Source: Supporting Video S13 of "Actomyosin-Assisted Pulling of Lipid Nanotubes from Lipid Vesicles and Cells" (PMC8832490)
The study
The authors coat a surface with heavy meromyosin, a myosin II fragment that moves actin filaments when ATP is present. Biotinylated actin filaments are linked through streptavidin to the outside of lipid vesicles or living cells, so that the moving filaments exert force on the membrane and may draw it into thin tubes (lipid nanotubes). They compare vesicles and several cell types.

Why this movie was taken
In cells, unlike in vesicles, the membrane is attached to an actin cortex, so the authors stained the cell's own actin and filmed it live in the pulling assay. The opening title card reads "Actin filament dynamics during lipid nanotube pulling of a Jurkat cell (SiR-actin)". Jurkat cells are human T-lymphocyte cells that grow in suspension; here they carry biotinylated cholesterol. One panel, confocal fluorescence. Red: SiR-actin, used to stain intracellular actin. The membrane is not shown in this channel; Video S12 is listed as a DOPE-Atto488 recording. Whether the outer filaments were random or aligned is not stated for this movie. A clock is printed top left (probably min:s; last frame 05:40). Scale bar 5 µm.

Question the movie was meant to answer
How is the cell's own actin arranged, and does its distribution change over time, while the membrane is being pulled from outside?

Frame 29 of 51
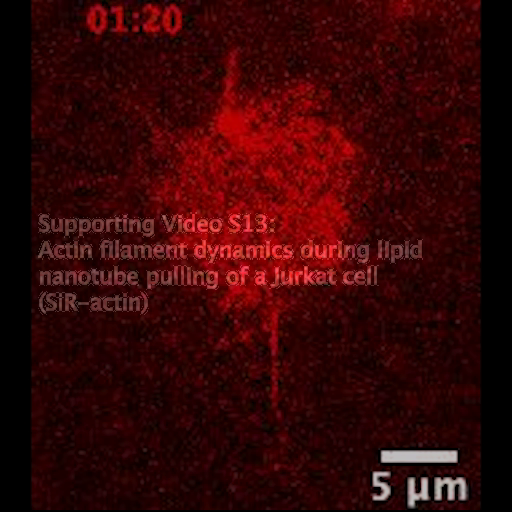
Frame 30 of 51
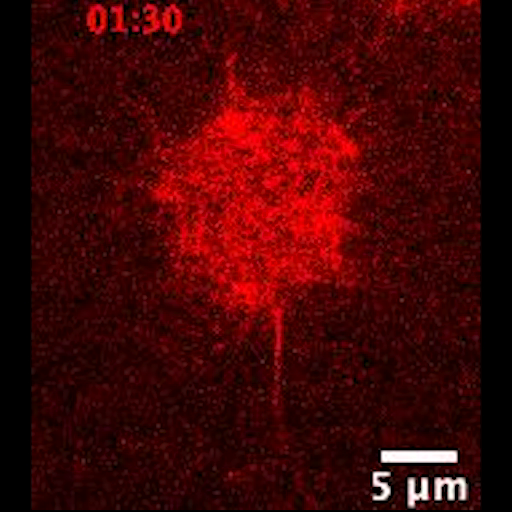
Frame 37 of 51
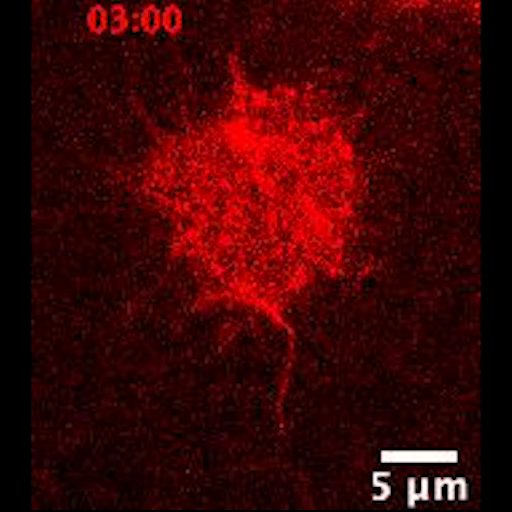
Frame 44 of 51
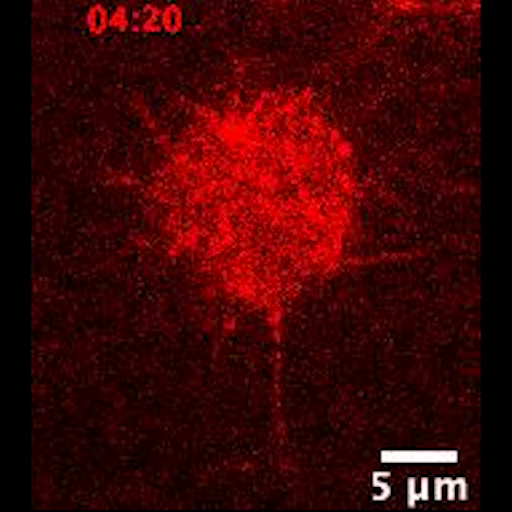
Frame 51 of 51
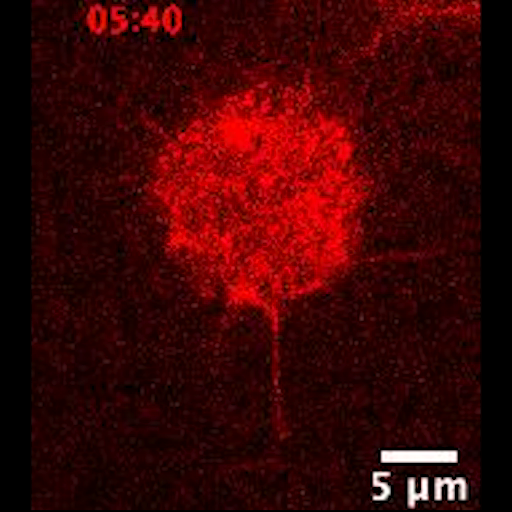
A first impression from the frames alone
A large actin patch appears inside the flank just after the outside strand has gone from that place. Seen: at 04:30-04:40 a bright strand, then a short turned segment, lies just outside this flank. At 05:10 a patch roughly 5 µm by 2 µm stands out inside the margin at the same level. It is absent or weak at 04:40 and has mostly dispersed by 05:20, when a broad bright area is seen in the opposite lower quadrant. The notes follow the strand but not this patch. Known: actin moved by heavy meromyosin glides along the surface, and T cells can assemble cortical actin within seconds. Inference: either the outer bundle glided beneath the cell, or the cortex answered a local pull with an actin burst. The later bright area could be the same bundle further along, but that quadrant brightens repeatedly (for example 03:00-03:20 and 04:00), so the link is weak. One event could also be coincidence.

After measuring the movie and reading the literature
Brief actin patch, no shown link to strand
In one T cell being pulled from outside, a patch of actin about 5 µm wide brightens at one edge for about half a minute to a minute, but actin flickers of similar size occur elsewhere in the same cell and nothing shows that the strand seen just outside caused it or became it.

This rests on one cell, one patch and one isolated strand. The needed controls (a second cell, an unpulled cell, the outer filaments in their own colour, a z-stack) do not exist in the files.

What is seen. An actin patch of about 5 by 2 µm appears inside the lower left margin in frame 47 (05:00), peaks in frame 48, keeps about two thirds of its excess in frame 49 and is gone by frame 51. The first reader lacked frame 47 and thought the patch had mostly dispersed by 05:20. Overall brightness is steady.

Is it special? Only mildly. Its lobes rank 6th and 7th of 153 actin excursions in this cell, and 13 of the 15 largest are elsewhere in space or time. Joined at a lower threshold, the patch ranks third of 171, and in one window size it is the largest single-frame deviation. Some larger events lie a few micrometres from other actin-positive tubes, so they are imperfect controls.

Did the strand become the patch? Not shown, and mostly against. The strand fades from 115k to 7k grey units over frames 45-48, with its near end held outside the margin beside a membrane tube. Both patch lobes rise together, the inner one peaking first; nothing moves in along the strand's axis. Frames are too far apart, and gliding too fast, to exclude it.

Did pulling or tube loss cause it? Untested. In S12, the membrane channel of the same cell, a linked tube breaks between frames 46 and 47. Across the cell, actin rises followed tube losses more often than expected in 2 of 6 overlapping binnings and not in the other 4. That is a hint at most.

The place was membrane-rich before, during and after the patch. I first leaned on this, but only 1 of 15 large events shares it, and that one is the patch itself. It is a co-location, not an explanation.

The paper says cellular actin is remodelled and enters tubes; the figures that show SiR-actin (3d, S10, S11) and the video legends do not mention body patches. The nearest opened work is actin recruitment to membrane evaginations after stretch release. What would be new is only the setting, with the link unproven. I read the patch as a cortical fluctuation that happened near a strand. Several cells with a rhodamine channel and faster frames would decide.

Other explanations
1. CORTICAL ACTIN RESPONSE TO TUBE OR STRAND LOSS, about 18%.
For: in S12 the kinked tube linked to the strand breaks between frames 46 and 47, and a small lower tube vanishes by 48. Post hoc, large sector tube losses were followed two frames later by top-5% actin rises more often than expected in 2 of 6 binnings (4 of 22 against 7 of 194, p = 0.017; 5 of 33 against 12 of 291, p = 0.02); without the patch p = 0.052 and 0.014.
Against: 4 of 6 binnings are not significant (p = 0.08 to 0.70), the tests overlap and are uncorrected, and the overall correlation is weak (r about -0.1 at lag 2, shift-null p = 0.09-0.14; none at lags 0 and 1). The strand's near end is about 4 µm from the inner lobe. No force readout.

2. OUTER BUNDLE GLIDED UNDER THE CELL, about 12%.
For: reported gliding 0.9-2.0 µm/s is fast enough; strand loss (115k) exceeds patch gain (49k); in frame 45 only 9% of the strand lies within 3 px of membrane.
Against: both lobes rise in frame 47 and the inner one peaks first; no excess along the strand's axis; most strand loss (45 to 46) precedes the patch, and the 46-to-47 loss (20k) is less than the gain (39k). Frames 10-20 s apart cannot exclude it.

3. NOISE, FOCUS OR DISPLAY, about 5%.
For: spatially correlated noise and single-frame maxima of 0.13-0.21 in every frame for a 42x34 window.
Against: lasts 3-4 frames at a fixed place with steady global brightness.

The opposite bright quadrant is at 1.07-1.20 times the cell mean throughout, so it need not be the same bundle.

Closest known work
PMC10569792 (opened) is nearest: membrane evaginations after stretch release recruit actin after a lag, through I-BAR proteins, Rac1 and Arp2/3, and are resorbed within minutes. Same: membrane-rich spot first, brief actin after. Differs: known stimulus, many events, membrane signal falls; here one event and the membrane stays. Left as new: only the setting (tubes drawn by outside motors on a Jurkat cell), with the link untested.

PMC13578904 (opened): actin growth and retraction cycles inside tubes pulled from axons; build-ups are in the tube, not the body.
PMC6898998 (opened): actin foci in primary T cells, not seen in Jurkat cells, on activating surfaces.
PMC5762918 (opened): travelling cortical waves coupled to membrane undulation in stimulated immune cells.
PMC12936205 (abstract only): actin waves in the lymphocyte synapse.

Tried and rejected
Strand mass against patch mass: totals allow transfer, timing does not fit. Strand axis followed into the footprint: nothing. Membrane enrichment as a general feature of actin excursions: 1 of 15, rejected. Space-time actin/membrane correlation: r = 0.245, no lead or lag resolved. Tube loss predicting actin rise: inconsistent across binnings. Earlier wording that larger events lay 'away from any outer strand' narrowed: several lie near actin-positive tubes. Title-fade frames 1-29 excluded.

